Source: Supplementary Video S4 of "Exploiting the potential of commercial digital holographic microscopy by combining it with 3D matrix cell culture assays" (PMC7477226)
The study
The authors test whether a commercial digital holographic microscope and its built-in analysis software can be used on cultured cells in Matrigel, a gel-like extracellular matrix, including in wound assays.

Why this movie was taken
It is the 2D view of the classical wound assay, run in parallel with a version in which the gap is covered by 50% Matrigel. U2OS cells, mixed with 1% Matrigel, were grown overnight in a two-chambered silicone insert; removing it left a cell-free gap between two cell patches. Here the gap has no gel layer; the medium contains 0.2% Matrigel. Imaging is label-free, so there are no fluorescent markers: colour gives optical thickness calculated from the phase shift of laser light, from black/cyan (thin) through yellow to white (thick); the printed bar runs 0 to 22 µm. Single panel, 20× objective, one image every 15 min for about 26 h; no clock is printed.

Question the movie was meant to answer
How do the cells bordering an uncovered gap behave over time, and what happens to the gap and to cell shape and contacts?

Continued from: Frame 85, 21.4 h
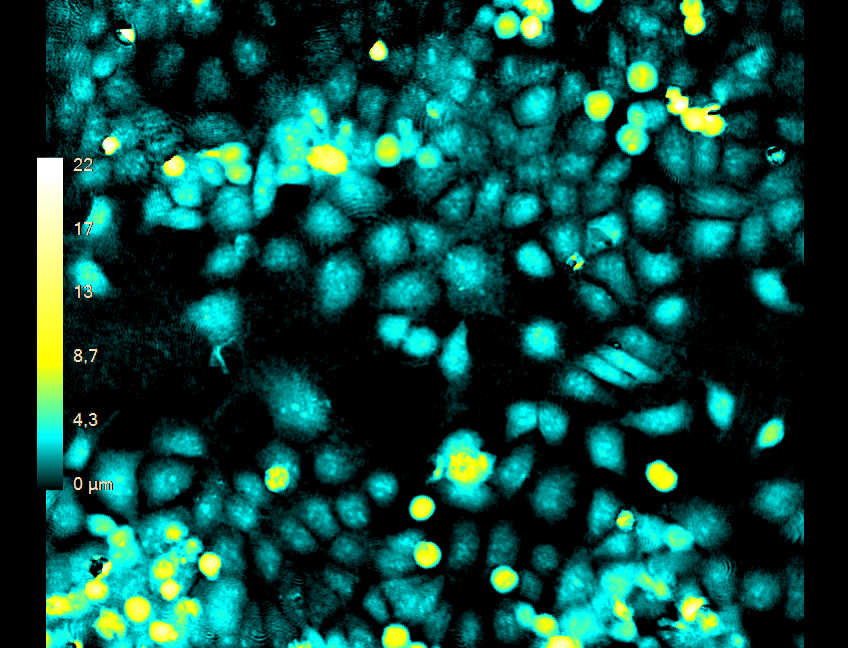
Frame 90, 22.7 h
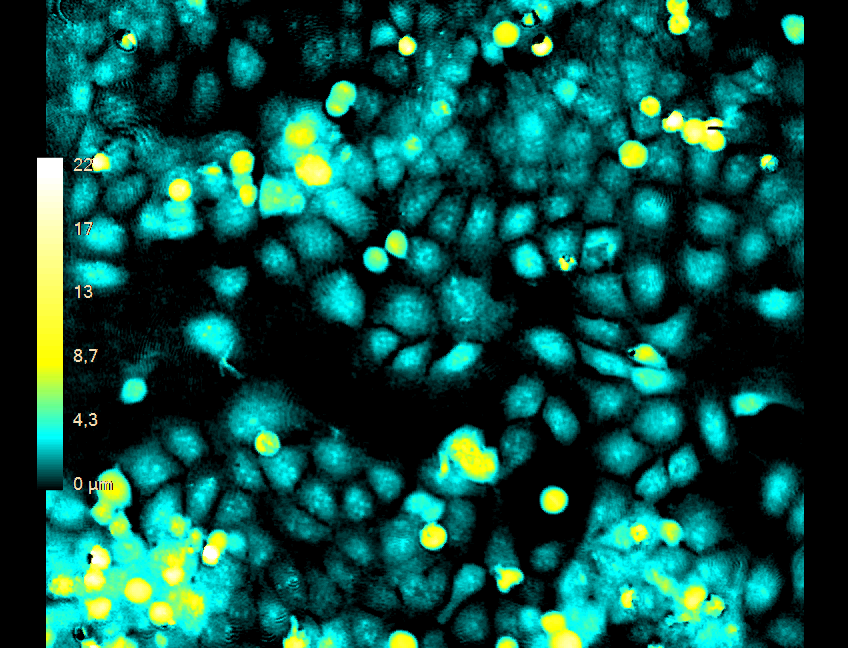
The loose bridge holds, but its cells keep rearranging. The two sister cells stay spread near the upper border cell while sliding past each other from side by side to a staggered line by 22.2 h. Contact therefore seems to restrain their advance without fixing neighbours in place, as weak junctions would allow. Their upper neighbour becomes compact and thicker between 22.4 and 22.7 h, perhaps entering mitosis.

Division again returns cells to the substrate: the elongating lower scout is a pair at 21.7 h and both daughters are flat by 22.4 h, which supports the anaphase reading. An upper cell rounds by 22.4 h and is a pair at 22.7 h, while a lower border cell rounds by 22.2 h and leaves bare space around it.

Elsewhere the gap closes slowly. The upper trio forms a row, elongated partly along the margin, while the fan-shaped lower cell drifts back toward its patch. On the lower flank, a compact cell crawls out alone behind a faint gapward fringe, probably a thin lamella.

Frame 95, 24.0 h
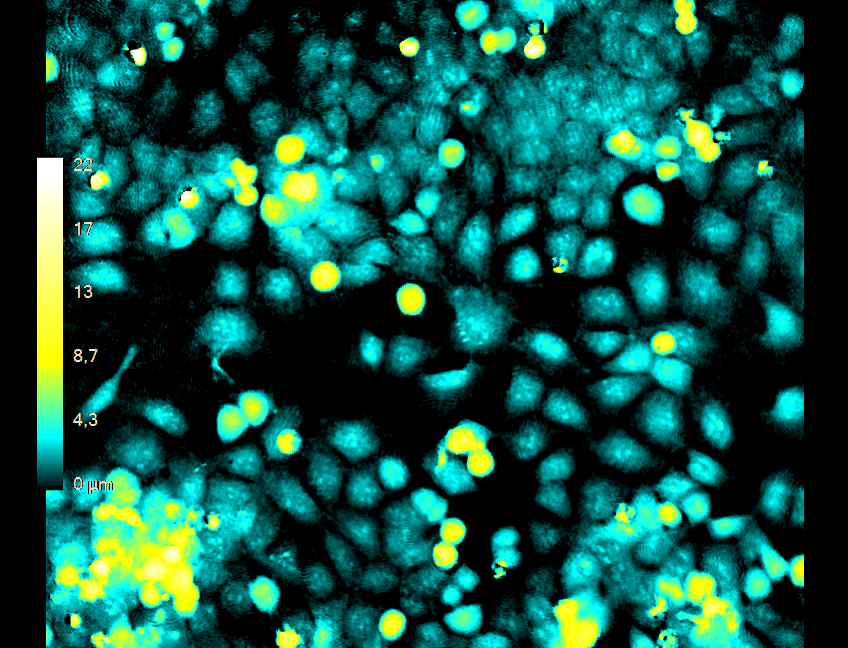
Mitosis now reaches the border cells themselves, so the open part of the gap narrows little. The fan-shaped lower cell is still spread at 22.9 h, draws in by 23.2 h, is round by 23.5 h and is a pair at 24.0 h, so its earlier drift back may have been partly pre-mitotic. On the upper side, one border cell is round from 22.9 h onward and another rounds only after 23.7 h, leaving bare substrate, consistent with adhesion loss and cortical myosin tension. The isolated round lower cell divides by 22.9 h and its daughters flatten by 23.5 h.

The upper trio's outer member pulls away gapward, its straight rear suggesting myosin tension. The lone lower-flank cell stretches, but its body slides sideways and back behind a long process, so protrusion has not yet won traction.

The bridge persists as loosely spaced cells, but its compact upper member becomes a sphere by 23.2 h. It is narrower than the mitotic cells and still undivided at 24.0 h, so dying or detaching now seems as likely as mitosis. In the lower patch, a thick multicellular mound grows quickly, so cells there pile up or cohere rather than spread.

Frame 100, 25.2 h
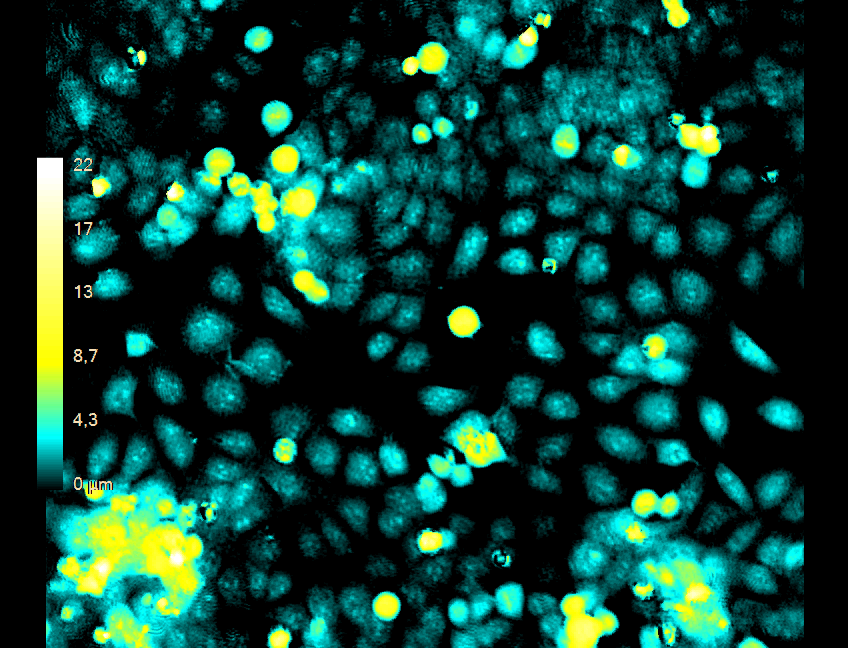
Division now fills a second narrow part of the gap. The daughters of the fan-shaped lower cell begin flattening by 24.2 h. By 24.7 h one has spread up to a thin branched fibre held by an upper border cell and still sits there. The fibre lay free on the substrate until that cell reached it at 19.6 h and dragged it along, so it is probably matrix or debris rather than a cell process, and no contact between the two cells is proven. The outer trio member also edges close to the lower front, leaving the gap as bare pockets between loosely spaced cells.

The lone lower-flank cell shortens as its body moves gapward along the line of its long process, becoming compact by 24.5 h. That process has therefore probably won traction; myosin II would then haul the rear forward.

Mitosis both refills and reopens space. The two round upper border cells divide by 24.5 h and 25.0 h, and the earlier pair re-spreads. A broad upper border cell first retracts its patch-facing edge, then rounds between 24.7 and 25.0 h, probably pre-mitotically, exposing substrate. The widespread dimming from 25.0 h is probably a phase-baseline change, not thinning.

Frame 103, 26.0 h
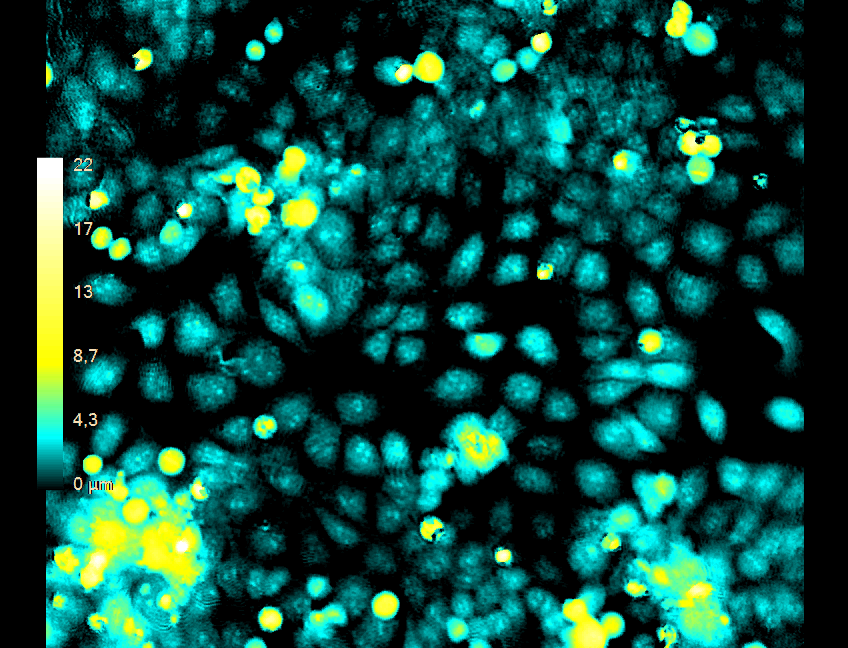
Division now fills space that mitotic rounding had just opened, so the gap ends as scattered bare pockets among loosely spaced cells. The rounded upper border cell was indeed mitotic: it is a dumbbell pair by 25.5 h, flattening by 25.7 h, and by 26.0 h its daughters have begun to cover the exposed substrate. Cytokinesis and integrin re-adhesion probably follow one another within half an hour here. At the upper flank, another cell goes from flat to round by 25.5 h and is a pair at 26.0 h, while a lower cell rounds by 25.5 h and stays round. Divisions deep in the upper patch again argue against free space as the trigger.

Migration adds little net closure. At the second narrow point the dragged fibre still lies between the two nearest cells, which stay close without a visible junction. A flank cell bends into a crescent with a curved tail, probably still anchored at its rear. Overall, individual crawling narrowed the gap first and proliferation helped populate it, without a visibly continuous sheet; lamellae too thin to register may join some cells.

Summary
U2OS cells close this gap mainly by crawling individually, while division adds cells behind and within the front. At 0.0 h both patches line an empty gap. Upper border cells move in after about 1.5 h and lower ones after about 2.5 h, probably once lamellipodia and adhesions have formed. From about 4 h scouts detach, stretch, compact and spread again, as expected if actin-driven protrusion and integrin grip alternate with myosin-driven rear release. Some stall, drift sideways or turn back. The typical bare span falls to about a third of the field height by 20 h and to about a quarter by 22.7 h, then barely narrows.

Divisions are evident from about 8 h in both patches, including away from the margin. Rounding interrupts migration, once pulling a scout well back (13.3 h), but many daughters flatten within an hour and some crawl on. A dividing lower leader helps form a loose bridge between 20.4 and 21.4 h, and cells close up at a second place by 24.7 h. A few round cells break up or stay undivided and are probably dying. At 26.0 h the gap has become bare pockets among loosely spaced cells. Actin, integrins and myosin are inferred from other work; adhesion loss at mitotic entry is established elsewhere (PMC9106588).

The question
The movie answers this partly: clearly for gap and cell shape, less so for contacts. Border cells leave the insert line (0.0 h) and enter the gap unevenly, with scouts ahead of both patches at 12.2 and 16.8 h. Their shapes alternate among compact, fan-like, tapered and round. Opposing fronts come close at 21.4 h, but closure is incomplete at 26.0 h. Neighbours often part and rejoin, suggesting weak contacts; phase cannot show junctions or the thinnest lamellae, and a thin strand between two cells from 24.7 h is a dragged fibre, not a cell process. Division contributes, but its share was not measured. One field, without the gel-covered gap beside it, cannot show what Matrigel changes.

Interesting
1. Mitosis may both slow and help closure. Rounding draws one scout back (13.3 h), holds a leader in place (19.9 h) and withdraws a fan (23.5 h); daughters then occupy new substrate. The sequence is clear; its net effect is uncertain. Track cells with a FUCCI cell-cycle reporter and compare closure when mitotic entry is blocked with a CDK1 inhibitor.

2. Thick multicellular mounds persist in the lower patch and enlarge, fastest between about 22 and 24.5 h, although bare substrate lies nearby. Cells may cohere or stick to Matrigel clumps there, or dying cells may collect. I am fairly sure of the growth, not the cause; phase errors may exaggerate height. Test with confocal imaging of nuclei, labelled laminin and a caspase-3 reporter.

3. Scouts pick up thin fibres lying on the substrate and drag them: a lower scout from 15.0 h, an upper one from about 20 h. This reports traction directly, but whether the fibres are Matrigel strands is a guess. Label laminin and image the fibres with active integrins.

4. Cells that meet across the gap stay near each other yet slide past one another (21.4–22.7 h). Contact may restrain advance without firm junctions, but crowding could too; confidence is low. Image actin, N-cadherin, which U2OS cells express (PMC4891081), and active Rac during collisions, then deplete N-cadherin.

